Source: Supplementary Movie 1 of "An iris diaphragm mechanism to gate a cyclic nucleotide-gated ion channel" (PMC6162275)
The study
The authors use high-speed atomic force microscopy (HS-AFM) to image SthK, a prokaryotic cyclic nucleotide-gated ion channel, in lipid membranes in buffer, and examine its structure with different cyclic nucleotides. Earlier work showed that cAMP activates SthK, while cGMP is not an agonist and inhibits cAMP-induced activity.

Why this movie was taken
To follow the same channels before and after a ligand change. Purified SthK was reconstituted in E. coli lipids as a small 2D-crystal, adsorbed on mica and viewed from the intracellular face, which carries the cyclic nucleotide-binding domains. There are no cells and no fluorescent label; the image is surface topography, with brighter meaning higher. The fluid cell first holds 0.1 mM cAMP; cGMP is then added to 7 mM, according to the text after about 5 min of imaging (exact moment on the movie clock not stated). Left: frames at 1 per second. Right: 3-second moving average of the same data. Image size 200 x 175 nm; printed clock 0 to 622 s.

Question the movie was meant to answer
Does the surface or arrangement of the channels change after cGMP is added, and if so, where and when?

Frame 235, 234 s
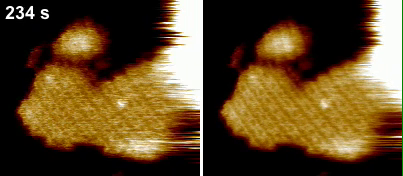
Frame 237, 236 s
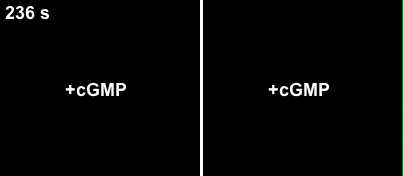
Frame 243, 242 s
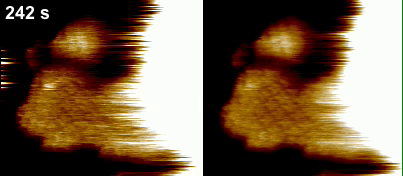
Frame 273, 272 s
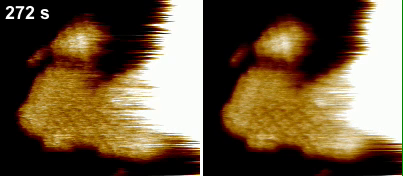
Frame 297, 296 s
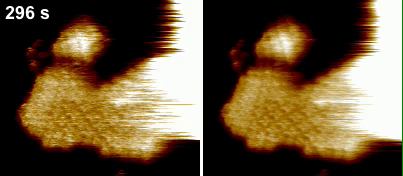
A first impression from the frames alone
The two-channel alternation disappears and channels pack more tightly without the lattice turning. Seen in frames: deep diagonal rows in cAMP give way to fine, closely spaced lines running about 45 degrees from them, clear at 412 to 420 s and again at 596 s. My earlier measurements put single rows at about 10.0 and 8.1 nm apart before and 9.3 and 7.2 nm after. Inference: in cAMP neighbouring channels sat in two inequivalent positions or heights; with excess cGMP they become equivalent and draw together, cutting area per channel by roughly 15%. A narrower CNBD ring could permit this. The background does not mention alternation, and it raises the possibility that neighbouring channels in cAMP differ in conformation, height or rotation.

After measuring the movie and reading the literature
Channel crystal loses two-level pattern and tightens
When cGMP outcompetes cAMP, a sheet of ion channels switches from a two-channel repeat (high and low neighbours, as the paper shows) to one where all channels look equivalent; the paper reports this, while this one patch also shows each channel taking about 15% less membrane area, a size that the other movies do not reproduce.

Not tested, or against: the drift test proposed by the first reader needs forward and backward scans, which are not supplied. The roughly 15% contraction is not reproduced in either other movie. Cause was not tested.

SthK channels in this crystal all show their intracellular side to the tip. In cAMP the surface repeats every two channels, seen as strong half-order spots near 13.6 and 12 nm. They stand far above background in 6 of 6 cAMP windows and are at background in 6 of 6 windows after 400 s, while finer single-channel spots survive. Neighbours have become equivalent. Movie 2 shows the same loss. Movie 3 shows loss and recovery with cAMP, though its cGMP stretch is weak and may contain caption cards. The "45 degrees" is not rotation: the lattice turns 2-4 degrees and different rows stand out.

Spacing also changes in Movie 1. Area per channel falls from 82.5 to 69.9 nm2. The image is stretched left to right, but each place compared with itself still loses 13.5-17.6%. The unconverted core keeps nearly its old spacing while the rim is tighter. The neighbouring island does not narrow; it grows taller, and the patch outline does not clearly shrink vertically. Movie 2 gives -6% in one window, but -1 to -7% by region, with +3.7% drift in cAMP alone and shear afterwards. Movie 3 cannot decide.

The paper explains most of this. Figs 2 and 3 describe two tetramers per 11.6 nm cell, rotated and 0.3 nm apart in height, becoming one per 8.1 nm cell, with CNBDs about 0.4 nm nearer the axis; Fig. 4 shows reversibility. The first reader's inference of inequivalent heights is correct and published. That a narrower CNBD ring permits closer packing is untested, and the authors place resting contacts in the voltage-sensor domains.

What the paper does not state is a contraction. Its cells imply 67.3 and 65.6 nm2, within error, and its packing models have nearly equal spacing. The authors' marks in one mixed patch, Fig. 3g, give 14% less area per cGMP channel (read by eye). So contraction is well measured in one movie patch, suggested by one published frame, small or undecided in two other movies. A strained rim could fit the tearing shown, but that is inference. The searches found no paper reporting it; MloK1 papers opened in passages have up/down packing and no lattice conversion.

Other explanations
1. Drift, shear or scan-scale change gives the spacing change: about 15% as the main cause in Movie 1 (core and rim differ in the same frames, stable for 200 s), about 50% for the small Movie 2 change, where the two lattice vectors also shear by 3-10 deg. It cannot remove half-order spots. 2. Lost resolution removes the half-order spots: rejected at about 2%, because finer first-order spots survive in Movie 1; in Movie 2 overall order is also poorer after cGMP, so this is weaker there. 3. Up-and-down insertion: about 1%, excluded by the paper's 4.6 versus 0.3 nm heights. 4. Left-right scanner distortion mimics the core/rim difference: real, but matched positions still contract by 13.5-17.6%. 5. Neighbours in cAMP differ in conformation rather than only in vertical position and rotation: about 10%. Not testable in uncalibrated movie grey levels; the paper sees the higher on one face as the lower on the other, which favours a vertical shift.

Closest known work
PMC6162275 (source; opened) is the nearest: same two-channel to one-channel lattice switch, heights, narrowing CNBDs, reversibility. What is left as new is only an area contraction in individual patches, not stated there and not consistent in size. PMC5034309 (opened, passages): MloK1 HS-AFM, cAMP-bound channels low, unliganded ones blink higher; alternating head-to-tail packing, no lattice conversion in passages read. PMC6461647 (opened, passages): MloK1 crystals, P42(1)2, CNBDs extend without cAMP; no spacing change in passages read. PMC9663499 (opened, passages): SthK cryo-EM, lower S4 moves outward in open states; no lattice. PMC7979858 (not opened, abstract): ligand-triggered phase transition in an RNA crystal.

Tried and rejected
Blur as the cause in Movie 1 (first-order spots survive); whole-image shrinkage (island width unchanged, its height grows); core versus rim alone (distortion exists in cAMP, so matched positions were used); absolute nm (square cell appears 10 x 8); patch area as a test (saturation and a new protrusion, inconclusive); Movie 3 areas (cGMP first-order amplitudes 1.3-2 against a 95th percentile of about 1; frames 109-122 were not each checked for caption cards, and the earlier window in a check did contain card text); two-site heights from the movie (grey levels uncalibrated). Not run: forward/backward scan comparison, because only one scan direction is supplied.

